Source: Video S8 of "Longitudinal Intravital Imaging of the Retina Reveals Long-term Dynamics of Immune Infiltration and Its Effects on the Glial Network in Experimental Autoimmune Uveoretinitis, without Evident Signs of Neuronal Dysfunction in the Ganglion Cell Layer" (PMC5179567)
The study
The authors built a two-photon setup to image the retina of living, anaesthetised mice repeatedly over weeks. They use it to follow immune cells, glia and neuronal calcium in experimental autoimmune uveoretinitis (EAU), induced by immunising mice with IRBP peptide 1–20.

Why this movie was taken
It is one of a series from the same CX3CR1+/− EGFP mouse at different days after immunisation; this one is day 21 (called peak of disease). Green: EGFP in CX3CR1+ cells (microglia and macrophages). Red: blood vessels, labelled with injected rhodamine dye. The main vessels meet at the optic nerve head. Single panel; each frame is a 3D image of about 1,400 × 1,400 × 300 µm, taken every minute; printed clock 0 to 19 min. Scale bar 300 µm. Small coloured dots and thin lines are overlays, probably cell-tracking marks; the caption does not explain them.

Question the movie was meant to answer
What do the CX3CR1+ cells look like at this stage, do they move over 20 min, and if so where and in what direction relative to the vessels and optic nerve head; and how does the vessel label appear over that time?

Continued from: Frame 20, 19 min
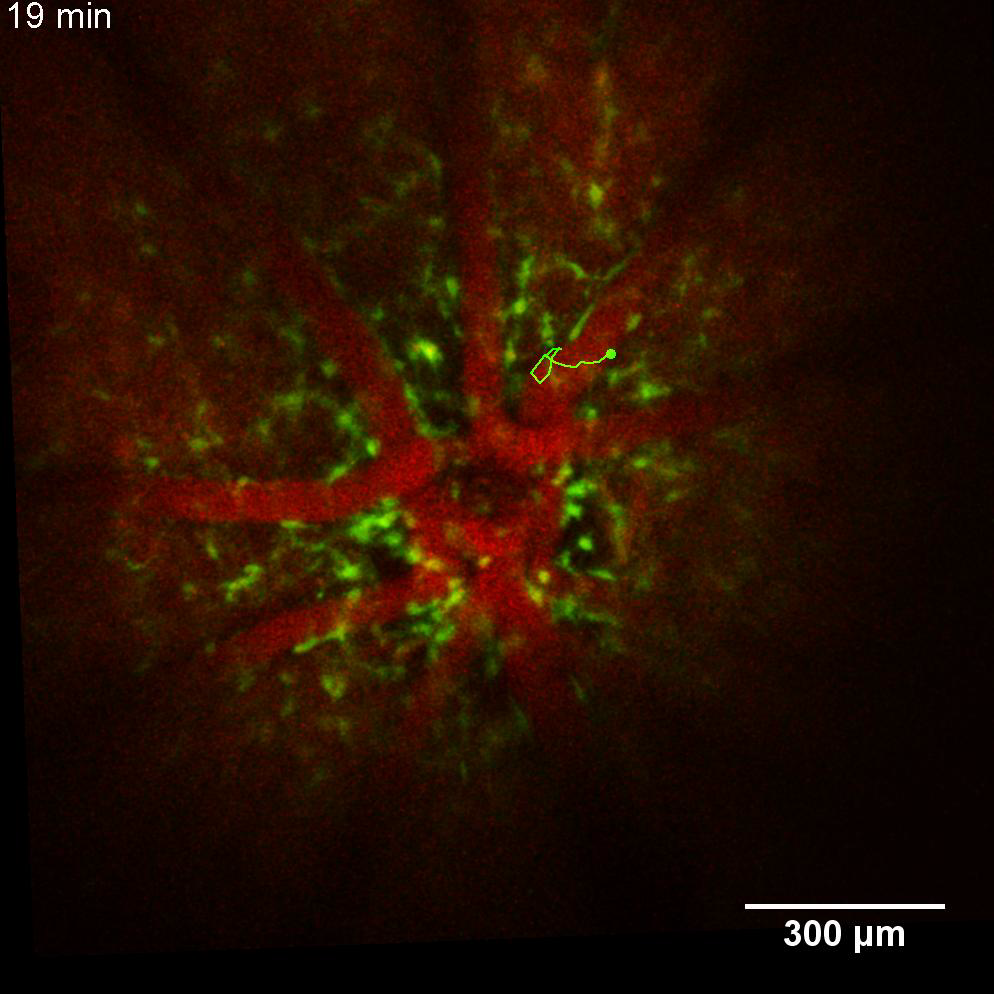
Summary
In this inflamed retina, CX3CR1+ cells form a largely settled population, joined by a few motile cells at vessels and in the disc. The settled cells are probably activated microglia and macrophages; EGFP alone cannot separate them. At 0 min they crowd around the optic nerve head and along vessel walls, and from 6 to 19 min nearly all stay within a few micrometres. The first tracked cell loops beside one vessel root until 12 min, then crosses that vessel by 19 min, as expected of local searching. A second runs about 460 µm along the same vessel toward the disc from 7 to 18 min, at roughly 30–55 µm/min; its elongated EGFP+ body is clearly visible under its mark from 11 to 17 min. A third mark moves outward along another vessel after 12 min. A disc cell stretches and shifts about 35 µm toward the disc centre, mostly after 12 min.

Rhodamine is largely confined to vessels at 0 min. From about 4 min the tissue between them brightens steadily, from a fifth of vessel brightness at 1 min to about two-thirds at 19 min. EGFP+ cells above the disc stay equally sharp, so focus is not the main cause there; leakage through a damaged blood-retina barrier is plausible. Below the disc, vessels and cells fade together in the first minutes, which does suggest focus.

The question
The movie answers this largely for cells, partly for the dye. CX3CR1+ cells are dense around the disc, many compact, elongated or with short, thick processes, and some lie flush with vessels (0 and 6 min); fine branches are not resolved. Similar crowding already appears in this mouse's day 7 and 14 movies, so it does not by itself mark peak disease. Most cells do not migrate over 19 min. The few movers share no direction: discward, outward or looping (12, 15 and 19 min). The discward runner and the disc cell are confirmed by EGFP itself; the looping and outward paths rest on overlays. Whether they crawl inside or outside the vessels is unclear. Rhodamine becomes progressively more diffuse outside the vessels (0 versus 12–19 min), while most upper vessels keep their displayed brightness; the movie does not establish why.

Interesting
1. Some distal vessels look darker than the surrounding haze by 15–19 min. Dye may be leaking behind them while they shade it. In the day 7 movie the tissue-to-vessel ratio also doubled, but there the vessels dimmed and the tissue did not brighten. Rhodamine grows grainier here, so falling plasma dye and a rescaled display could contribute. Leakage at three weeks of EAU is known [PMC8979956]. Confidence is moderate. Quantify raw signal at matched depths, and compare large and small dextrans in EAU and healthy mice.

2. Two tracked cells behave differently on one vessel: one runs to the disc, the other loops. They could be different leukocyte types, or one could be helped by flow inside the vessel: patrolling monocytes average about 36 µm/min in carotid arteries and 9–17 in smaller vessels, where loops are common [PMC5742122]. Confidence is low to moderate. Label the endothelium and add CCR2 or Ly6C markers, with faster imaging in depth.

3. An EGFP+ strand about 140 µm long hugs one flank of that vessel and persists from 0 to 19 min. It has two bright segments, each roughly 60 µm, with a dim gap, so it is probably two perivascular cells end to end, though one stretched cell is possible. I am confident it persists, less sure what it is. Confocal imaging with CD206, a basement-membrane stain and a microglial marker such as P2RY12 could tell.

